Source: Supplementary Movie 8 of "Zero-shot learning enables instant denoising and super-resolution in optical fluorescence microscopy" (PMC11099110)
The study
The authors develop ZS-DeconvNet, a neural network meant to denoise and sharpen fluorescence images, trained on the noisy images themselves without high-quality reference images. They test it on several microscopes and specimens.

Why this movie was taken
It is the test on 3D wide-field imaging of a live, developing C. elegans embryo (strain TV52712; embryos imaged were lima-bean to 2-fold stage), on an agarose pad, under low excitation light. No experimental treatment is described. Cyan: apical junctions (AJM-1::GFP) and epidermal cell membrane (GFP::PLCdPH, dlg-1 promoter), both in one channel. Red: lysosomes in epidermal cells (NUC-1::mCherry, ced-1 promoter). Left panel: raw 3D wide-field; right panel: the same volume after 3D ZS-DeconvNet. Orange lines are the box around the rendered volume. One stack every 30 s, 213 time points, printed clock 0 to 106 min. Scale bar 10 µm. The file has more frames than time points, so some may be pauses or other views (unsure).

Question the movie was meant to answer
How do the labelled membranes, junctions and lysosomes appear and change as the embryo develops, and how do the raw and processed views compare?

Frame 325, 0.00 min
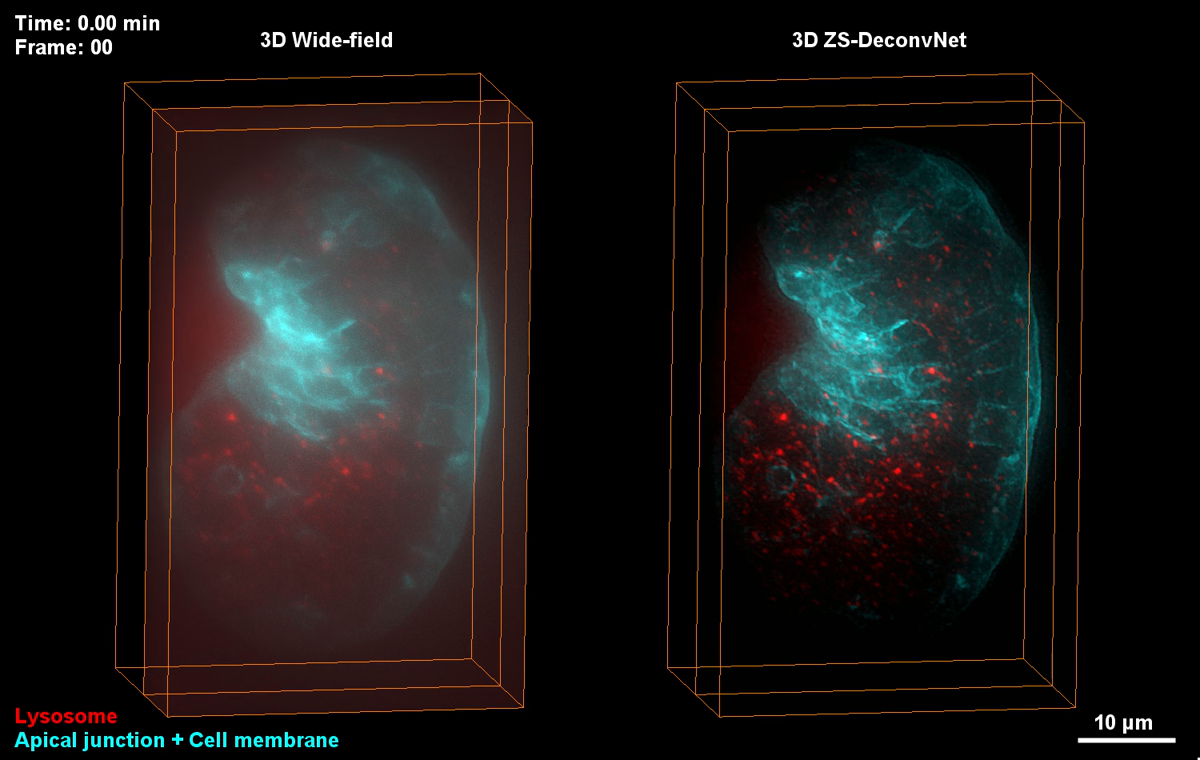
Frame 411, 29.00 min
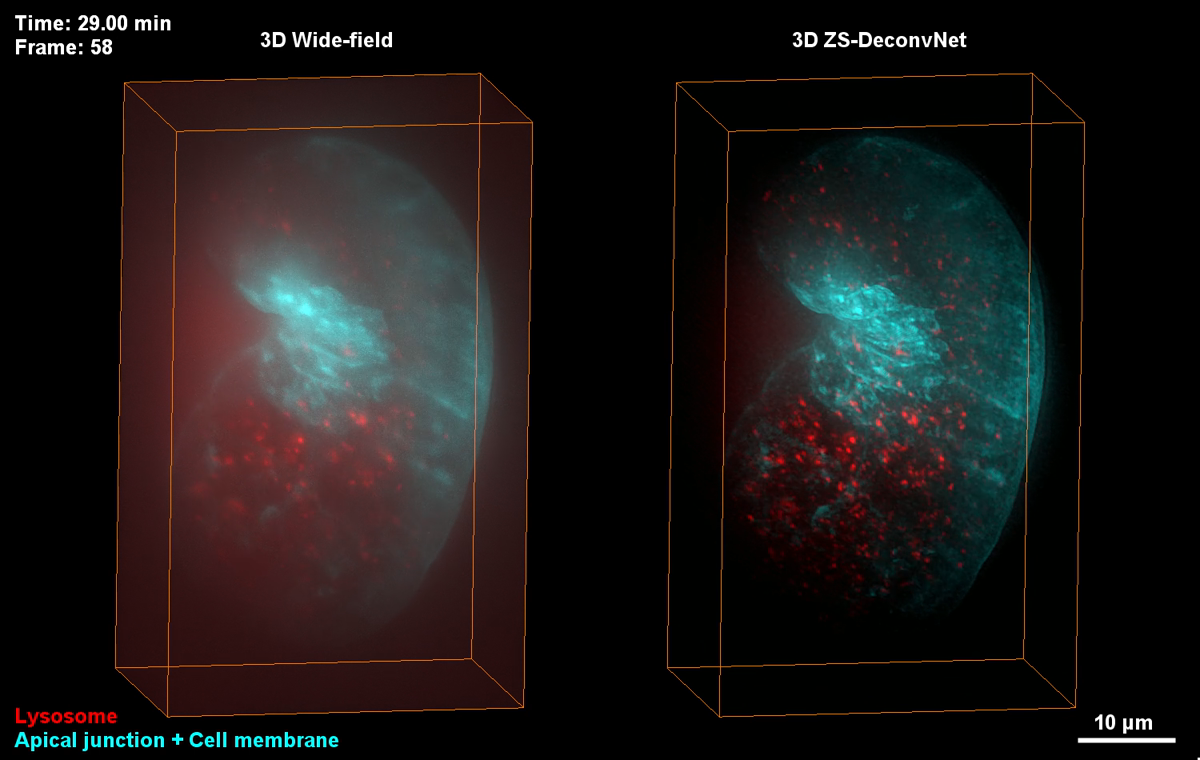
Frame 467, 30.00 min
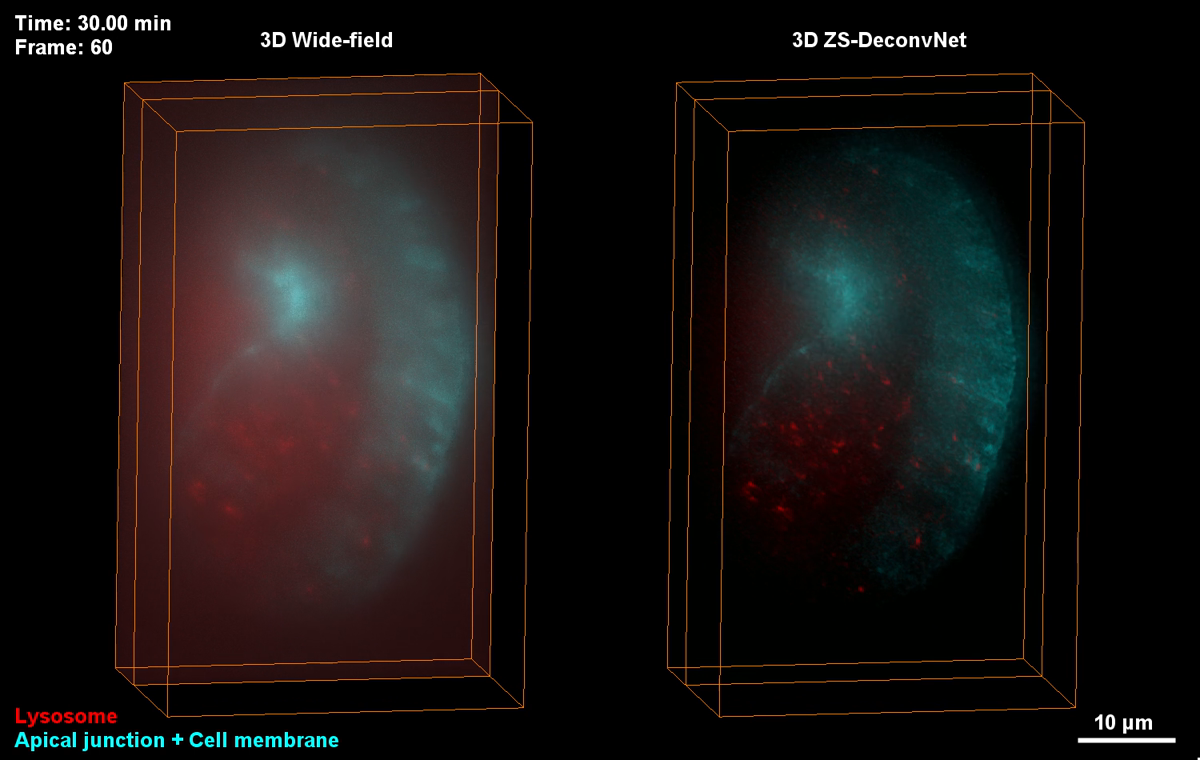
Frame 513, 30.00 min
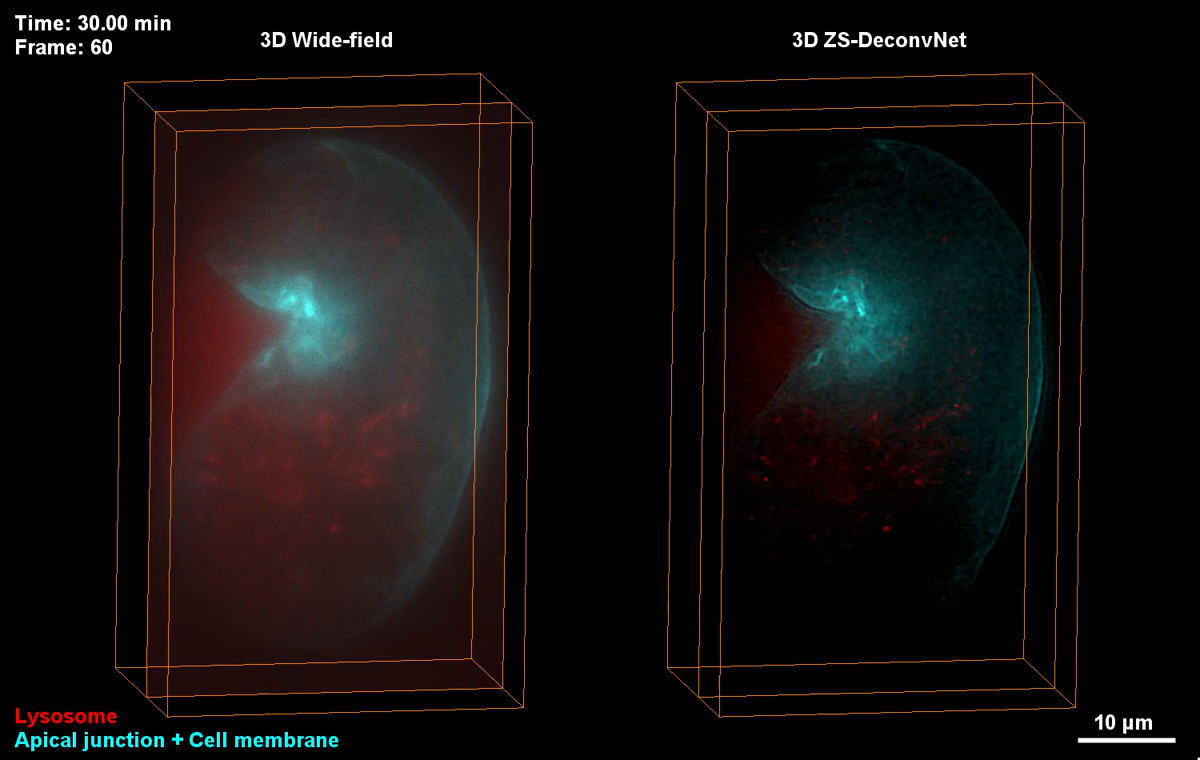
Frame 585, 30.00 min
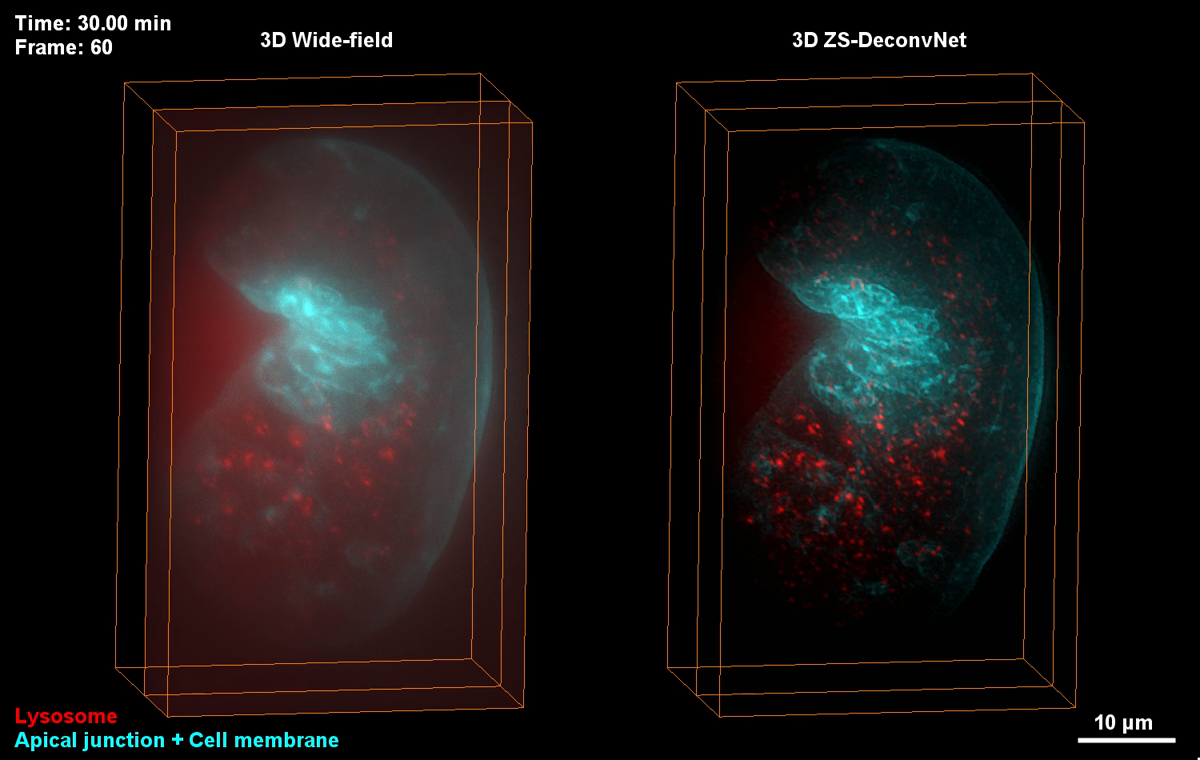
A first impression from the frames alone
Cross-borders between presumed dorsal cells vanish within 30 min while the long boundary beside them stays. Seen: evenly spaced box-like outlines near the outer curve at 0 min; at 30 min, at the marked places, nearly all cross-borders are missing while a beaded line along the body persists. Established: dorsal epidermal cells fuse into hyp7 between comma and two-fold stages. Inference: this is hyp7 fusion, and one short remnant border may mean that neighbouring pairs fuse in sequence rather than together. Only two cut volumes show it, so order and speed are unknown and the planes may not match exactly.

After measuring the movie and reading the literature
Skin cells merge along a worm embryo's back
In one worm embryo, five clear walls between neighbouring skin cells on the back are present at 0 minutes and no longer seen at 30 minutes while the long edge of the row stays, which fits the well-known cell merging that the authors themselves mark with arrows and plot in their figure.

The movie alone cannot show when or in what order borders are lost, has no no-fusion control, and compares two cuts that are not anatomically identical. Everything below is one embryo and one row of cells.

Along the outer curve, box-shaped epidermal cells are outlined at 0 min. In the straightened strip there are six cross-borders, five strong, about 2.5-3.8 µm apart. At 30 min none of comparable contrast is found in any of nine sampled cuts; what remains is mainly a small cross-shaped remnant. The long boundary beside the row keeps its contrast, 13.0 and 13.5. The raw panel agrees: five borders at 0 min, none at 30 min in the held cut at a relative threshold of 0.06 and at most one in the others. So the network did not make the loss.

Some measurements go against a stronger claim. The background dims, and if processed peaks are divided by it, low thresholds return as many irregular peaks at 30 min as at 0 min (10 against 6 at 0.2). Looser raw thresholds leave up to three. Implanted borders were found in 98-100% of trials at typical contrast but only 70% at 0.75 and 38% at 0.38. Strong borders are gone; faint remnants may persist. At 0 min one cut step loses half or more of the borders, and at 30 min the long boundary lies about 3 µm nearer the dorsal edge, so plane mismatch probably exaggerates the contrast.

The paper's own figure decides the matter. Fig. 4h shows borders at 1 and 3 min, broken ones at 13 min, none clear at 47 min, labelled hypodermal cell fusion. Matching spacings suggest the same row (inference). The movie legend names the fusion and arrows mark it in both pauses. Membrane merger itself and its cause are not tested here.

That neighbours fuse at different times is compatible with Fig. 4h at 13 min, where one border is continuous and others in pieces, but it is known. Dorsal borders disappear progressively, with 4±1 left at two-fold and all kept in eff-1 mutants. With the same AJM-1::GFP transgene, 17 dorsal cells fuse stepwise by 1.5-2 fold.

Verdict: a real observation, correctly interpreted, already labelled and plotted by the authors and established before them. Nothing new remains beyond a border count in one embryo.

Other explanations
1) Mismatched plane or embryo roll hides intact borders. For: counts fall within one cut step at 0 min, the long boundary shifts about 30 px, ventral anatomy differs. Against: none of nine sampled 30-min cuts shows strong borders, and Fig. 4h shows partial loss at 13 min. 0.04 as the main cause; it may exaggerate the contrast.
2) Dimming. For: background falls in both panels, and background-normalised processed counts at low thresholds do not fall. Against: long boundary keeps its contrast and implanted strong borders are found; normalised raw contrast still falls from 5 to 0 at 0.06. Below 0.01 for strong borders; faint remnants stay possible.
3) Network artefact. Against: raw panel shows the same five borders and the same loss. Below 0.01.
4) Junction protein lost without membrane merger. Not separable here; published eff-1 mutants keep these junctions at this stage, which makes it unlikely.

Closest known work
Nearest: source PMC11099110 (opened): same movie, same process, already labelled.
PMC5612239 (opened): dorsal hyp7 fusion, comma to two-fold, DLG-1::TagRFP; borders progressively disappear, 4±1 left at two-fold (n=12), all kept in eff-1. Differs: separate junction marker, many embryos, mutant control.
PMC4723337 (opened): AJM-1::GFP, the same transgene jcIs1; 17 dorsal cells, 16 contacts, fuse by 1.5-2 fold, stepwise, with reproducible timing, position and orientation; junctions kept in strong eff-1 mutants.
PMC12772960: seen in search only.
What is left as new: nothing beyond a border count in one embryo.

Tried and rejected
Uncut 0-30 min renderings (frames 345-417): depth overlap hides single borders, so no order or speed. Lateral cross-borders as internal control: none at either time. Background-normalised low thresholds in the processed panel: they pick up 6-12 irregular peaks at 30 min, so cannot prove that faint borders are gone. Frame 529: arrows give false peaks. Search for Mohler's original study found no open copy.

